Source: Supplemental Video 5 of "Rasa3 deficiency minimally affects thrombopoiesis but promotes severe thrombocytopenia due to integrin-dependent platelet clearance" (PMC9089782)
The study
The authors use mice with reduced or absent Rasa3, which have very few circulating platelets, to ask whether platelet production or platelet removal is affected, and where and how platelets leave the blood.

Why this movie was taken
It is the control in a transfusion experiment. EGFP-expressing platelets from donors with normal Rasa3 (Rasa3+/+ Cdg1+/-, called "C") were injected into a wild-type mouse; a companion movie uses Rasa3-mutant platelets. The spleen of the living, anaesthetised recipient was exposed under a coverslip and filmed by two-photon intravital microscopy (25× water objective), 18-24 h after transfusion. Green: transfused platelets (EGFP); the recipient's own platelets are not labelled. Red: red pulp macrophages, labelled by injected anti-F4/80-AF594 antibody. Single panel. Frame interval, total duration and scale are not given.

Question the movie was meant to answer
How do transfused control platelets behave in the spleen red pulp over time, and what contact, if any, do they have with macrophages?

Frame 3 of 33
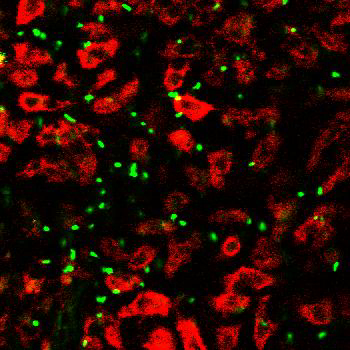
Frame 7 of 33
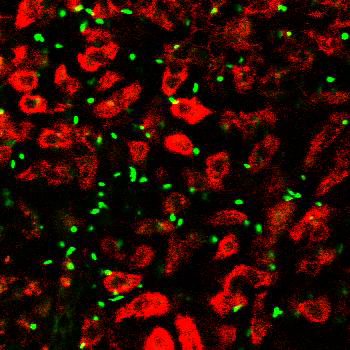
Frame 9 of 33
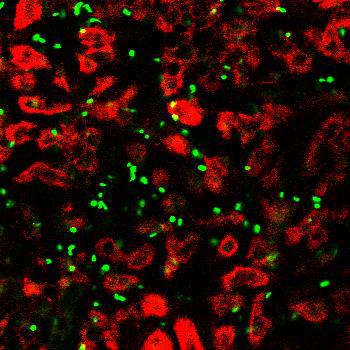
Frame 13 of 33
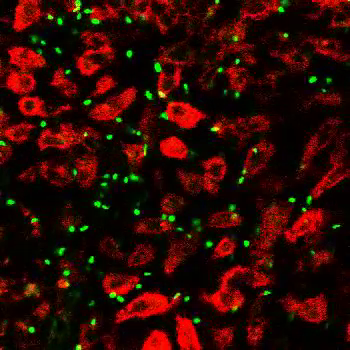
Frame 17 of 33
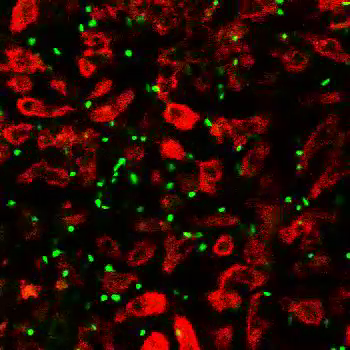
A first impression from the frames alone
The recurring macrophage spot starts as one of a fixed pair of small EGFP bodies, and only one remains later. Seen: in frame 2 two small EGFP spots overlap the lower-left edge of this macrophage; frame 1 shows the cell without them. Two small spots with similar spacing and orientation recur at this place in most frames from 3 to 18, even when the cell is out of view. From frame 19-20 a single spot dominates and later sits in the cell's lower half. Both look smaller than many free platelets. The notes followed one spot from frame 3 but not the pair or the frame 2 overlap. Inference: two neighbouring adhesion points on this cell, one platelet pulled into two connected parts, or two fragments, one later lost or taken up. Small size and long co-localisation with one macrophage make piecemeal removal (nibbling) a possible reading, not a demonstrated one.

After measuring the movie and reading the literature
Two neighbouring platelets, one leaves the view
In one film of a mouse spleen, two small transfused platelets sit side by side near one macrophage for about half the movie, then one disappears from the imaged plane while the other stays, as happens to most resident platelets in that film, and no sign was found that the macrophage bites pieces off them.

The spleen holds many platelets at rest, so platelets pausing in the red pulp are expected. The question is whether one pair beside one macrophage shows more, such as a platelet being pulled apart. What could settle this is missing: there is no z-stack, membrane dye, time scale or untransfused spleen.

The pair is real. Two small green bodies lie side by side in 15 of 15 frames from 2 to 16. The lower one, B, keeps its tissue position to the end. The upper one, A, is not found from frame 19 on. Frames 26 to 28 resemble frames 11 to 15, where A was bright, yet A is not at its site. That loss is ordinary: of 47 spots resident in frames 11 to 15, 28 were not found again in frames 26 to 28. Whether they left or sank cannot be told.

Several parts of the first reading fail. The pair is not fixed: spacing falls from 10.8 to 6.5 pixels, and at frame 17 the upper body jumps. Frame 1 already holds a dim B. Long contact with the macrophage is not shown: A overlaps red in only 2 to 7 of 15 frames and B in 3 to 9, depending on threshold. B shows no steady movement into the cell. A third body lies close by.

Separate neighbouring platelets fit best. Light midway between the bodies exceeds what their own blur gives in only 1 of 15 frames, so no bridge is seen, though a very thin one could be missed. B's in-focus signal does not fall, as repeated nibbling would predict. Close steady pairs are common here, 19 against 7.5 by random placement, although that excess also says that neighbours are not independent. The mutant-platelet movie has 215; the liver movies could not test it. On the other side, both bodies are small for this field and their sideways steps are correlated at 0.81, which shared tissue motion or a link could both give.

The source paper says most control platelets make only transient contacts; its Figure 3 and Supplemental Figures 2 to 4 do not show this pair. The closest opened work adds only fixed-tissue retention in rats. Nibbling of platelets by red pulp macrophages did not appear in the searches.

I conclude that neighbouring platelets rested near one macrophage and one left the plane or site (about 75%). Fragments or nibbling stand at about 3%.

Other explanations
Focus or a small change in depth alone removes A (about 0.10). For: planes differ greatly in frames 20-25 and 29-32, and most residents of frames 11-15 (28 of 47) are not found in 26-28, which shows either turnover or imperfect plane matching. Against: red tissue matches well in frames 26-28 and B, in the same place, is still found, though dim in 27-28.
One platelet in two linked parts (about 0.04). For: similar small size, shared x motion. Against: bridge excess in 1 of 15 frames, spacing shrinks, 4 px relative jump at frame 17.
Fragments or nibbling (about 0.03). For: small size. Against: no parent body seen, no loss of in-focus B signal, no steady inward movement, overlap with red in a minority of frames.
A engulfed, or B already internal (about 0.05). For: B lies inside the 2D outline in frames 1-2, 20-25 and 29-32. Against: no enclosure of A seen. One plane cannot settle it.
Autofluorescent granules (about 0.03). For: B is small and stays put. Against: A moves and disappears, both are bright green outside red. No untransfused control.

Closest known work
Nearest opened: PMC9089782, the source: same movie, mostly transient contacts of control platelets; also states that the spleen retains up to one-third of circulating platelets, most of which return to blood. Left as new: only a description of one long-resident pair and the counts of resident spots in this film.
PMC6927931 (opened by keyword): platelets retained in rat spleen, fixed tissue; infused human platelets in controls lie outside the marginal zone; no live tracking.
PMC12716991 (opened by keyword; abstract): macrophages nibble opsonised targets depending on target tension; the search terms gave only a reference-list hit. A lead, not evidence.
PMC3022012 (abstract only): macrophage nibbling of antibody-coated B cells in culture; no platelets.
PMC8564511 (abstract only): Kupffer cells destroy desialylated platelets; liver.
The searches returned no paper on live nibbling of platelets by red pulp macrophages, which is a limited search.

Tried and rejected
A/B brightness anticorrelation as proof of different depths: seen in single frames (6, 13), not overall (rho -0.20, p 0.45). Shrinking spacing as a focus effect: not related to cell red (p 0.42). Loss of A as a special event: rejected by the base rate, 28 of 47. B moving from edge to interior: no steady trend. Long contact with the cell as an established fact: withdrawn, since red overlap is found in 2-9 of 15 frames. Liver pair counts: dominated by marks in the image corner. The random-placement null treats tissue as uniform, so the excess of pairs may reflect shared vessels or cords. The base-rate test uses whole-field registration and cannot separate departure from sinking. Residence in Video 6 cannot be compared in minutes.

